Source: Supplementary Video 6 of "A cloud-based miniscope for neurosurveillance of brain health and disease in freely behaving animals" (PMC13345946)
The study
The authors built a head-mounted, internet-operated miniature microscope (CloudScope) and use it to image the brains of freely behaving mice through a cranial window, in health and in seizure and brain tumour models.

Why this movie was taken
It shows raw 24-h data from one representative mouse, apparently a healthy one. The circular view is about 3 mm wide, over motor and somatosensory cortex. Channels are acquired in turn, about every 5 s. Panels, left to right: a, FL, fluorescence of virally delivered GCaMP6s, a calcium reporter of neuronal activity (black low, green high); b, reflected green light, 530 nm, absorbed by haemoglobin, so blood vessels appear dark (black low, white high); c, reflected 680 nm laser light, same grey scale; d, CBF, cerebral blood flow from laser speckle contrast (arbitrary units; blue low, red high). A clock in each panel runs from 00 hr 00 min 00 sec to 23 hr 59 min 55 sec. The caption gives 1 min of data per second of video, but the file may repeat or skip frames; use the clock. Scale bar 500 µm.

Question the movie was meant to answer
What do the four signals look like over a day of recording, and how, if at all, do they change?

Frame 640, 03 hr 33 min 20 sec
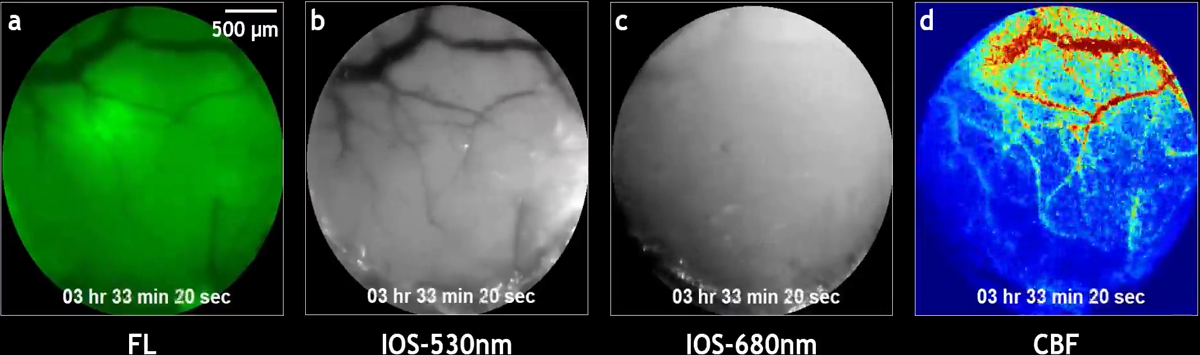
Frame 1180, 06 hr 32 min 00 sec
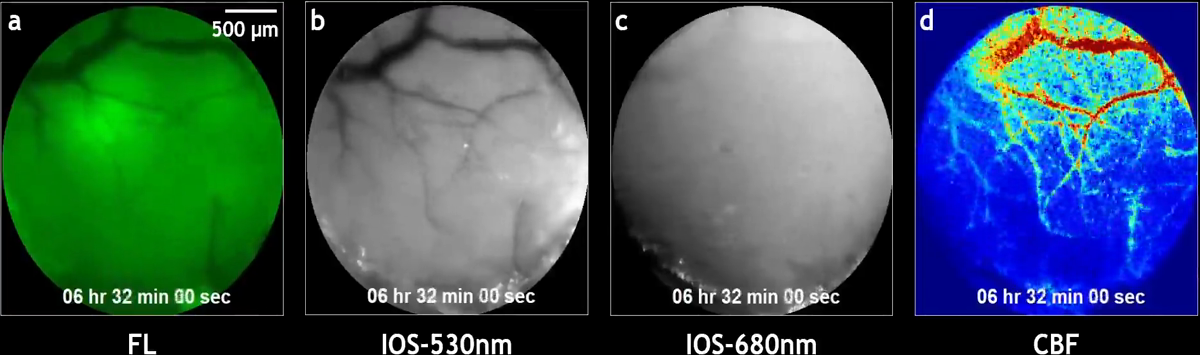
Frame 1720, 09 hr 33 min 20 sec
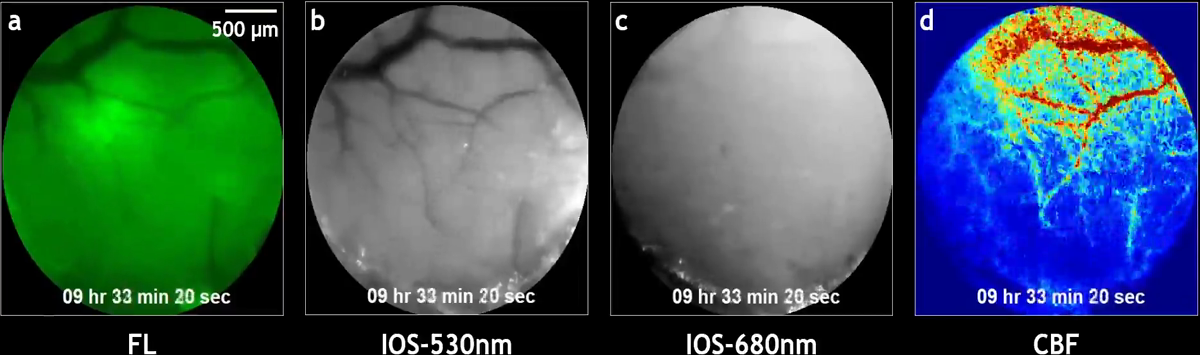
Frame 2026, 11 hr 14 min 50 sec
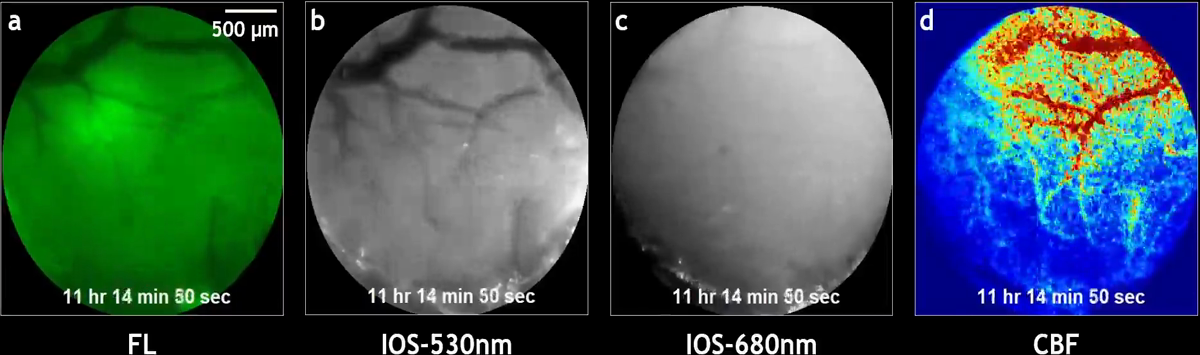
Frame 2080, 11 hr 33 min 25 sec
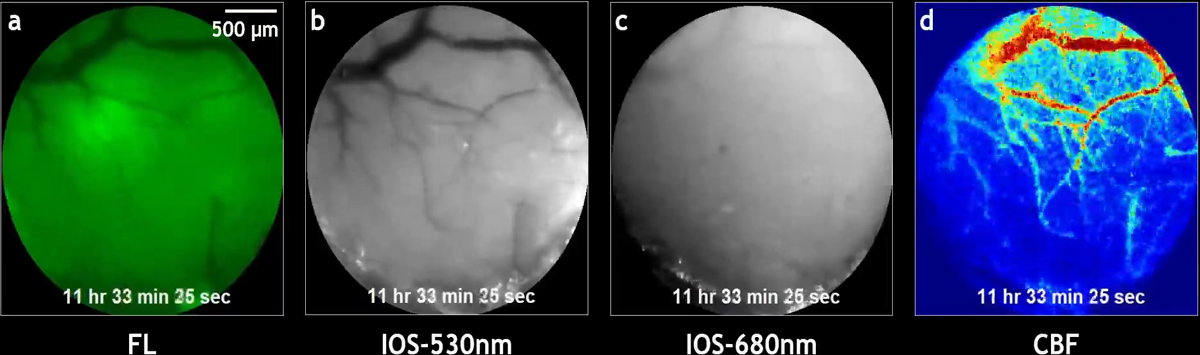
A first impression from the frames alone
Brief window-wide blood-volume bouts in a still mouse, usually gone within one 160 s view. Seen: from a quiet state the flow index jumps by about half to double in vessels and tissue while 530 nm tissue darkens about 9-14% and the loop's arms look broader. Most bouts are gone at the next view. The study's behaviour track scores minimal mobility for most, so movement is a weak cause. Established: in other mice REM sleep dilates arterioles and raises blood volume above waking levels. Inference: many bouts may be REM episodes, so sleep-related haemodynamic events could be picked out optically in a freely moving mouse. Brief arousals or systemic pressure or CO2 surges are alternatives.

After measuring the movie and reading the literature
Brief blood surges in a resting mouse brain
In one mouse, blood volume and flow surged across the imaged cortex at least 15 times in a day while it was scored as barely moving, which may be dreaming (REM) sleep, but sleep was not recorded and the paper already plots these surges.

What is untested comes first: no brain-wave, muscle, breathing or pressure recording exists here, and the decoded views are 160 s apart. Sleep state, onset and exact duration cannot be measured.

What is seen is solid but narrow. In one mouse on one day, 16 of 285 views scored as minimally mobile darken by more than 8.5% at 530 nm, making at least 15 bouts. Flow index rises by a median 61%, the darkening is similar in four regions, and four of five measured vessel lines broaden while one narrows. Steady 680 nm light, image shift of at most 0.4 px and sharper edges speak against lamp, motion and focus. In 11 of 15 bouts both neighbouring views are near baseline.

The bouts are not exclusive to stillness: 10 of 256 other views pass the same threshold. Nor are they shown to be a separate class: one 1% bin is empty, and no bimodality test was run. Movement ticks lie at or near four of seven bouts I could compare, so 'still' means only the MM label.

REM sleep is my best reading at about 60%. Head-fixed mice show large dilation in REM, reversing within seconds of waking, and rats show brain-wide REM hyperaemia. The paper's example E4*, also in M2, ramps for roughly 1.5 min and ends after a movement, but I did not match it to a bout. Against REM: corrected GCaMP rises (+3.0% against -1.7% in quiet views), no large bout passes threshold in about 2.5 h of rest between 18.1 and 21.15 h, and light and dark rates are similar. Brief arousals remain the main rival at about 25%. My comparison with active views was biased by how I chose them, and I do not use it.

The second-day movie of the same mouse has 15 candidate peaks, at least two contaminated; on the healthy day the same method found 11 of the 15 bouts and five other peaks. No other mouse was tested.

The finding is not new. Fig. 1k,l plots these spikes in this recording, and the text links such events to sleep or arousal. The nearest outside paper I opened is Turner 2020, which staged sleep directly. Only the count and size of the bouts are added here.

A cheap next step is to measure onset and duration in the stated public 24 h series, then record EEG and EMG.

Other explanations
1. Brief arousals, grooming or fidgets scored MM: about 25%. For: ticks at 4 of 7 bouts, GCaMP rise, similar surges when active. Against: waking from sleep is reported to constrict vessels; 3 of 7 have no tick.
2. NREM slow fluctuations: about 7%. For: immobility, large amplitude. Against: bouts are isolated by tens of minutes; 160 s sampling is too slow to settle it.
3. Systemic pressure or CO2 surge alone: about 5%; untested; may also accompany REM.
4. Illumination, focus, motion or colour scaling: about 2%. Against: 680 nm flat, shift at most 0.4 px, sharper edges, and agreement of two contrasts.
5. Seizure or spreading depolarisation: about 1%; healthy day, no GCaMP burst in these views.

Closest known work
Nearest: PMC13345946 (the source, opened) plots these events and suggests sleep or arousal. Nearest outside: PMC7758068, Turner 2020 (opened): head-fixed mice with recorded sleep states; REM ramps blood volume, dilates arterioles about 50%, and reverses within seconds of waking. Same: large volume rise in stillness. Differs: true staging, head fixation, no flow map.
PMC9941497, Bojarskaite 2023 (opened): head-fixed, naturally sleeping mice; dilation through REM, constriction on waking.
PMC6299136, Bergel 2018 (opened): rats; REM hyperaemia above waking in most regions by functional ultrasound.
PMC13408869 and PMC6327063: search openings only.
Left as new: only a count and size of the bouts in one freely behaving, cabled mouse.

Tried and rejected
Volume-to-flow comparison with active views (530 nm -10.3% v -4.3%; flow +61% v +49%; corrected GCaMP +3.0% v +5.9%): not used as evidence, because MM views were picked for darkening and active views for flow, which biases it.
Camera views: a dark shape in the upper right corner in most, by eye only; the stamped times run about 5 min later than my labels, so they do not bracket the bouts and cannot show sleep.
Calling the right Y branch an arteriole: withdrawn, vessel type not established for this mouse.
Finer sampling: unavailable. Figure files not on disk. Healthy dashboard HbT correlates only 0.46 with the movie. Seven searches found no mouse miniscope paper staging REM optically, which is weak negative evidence.

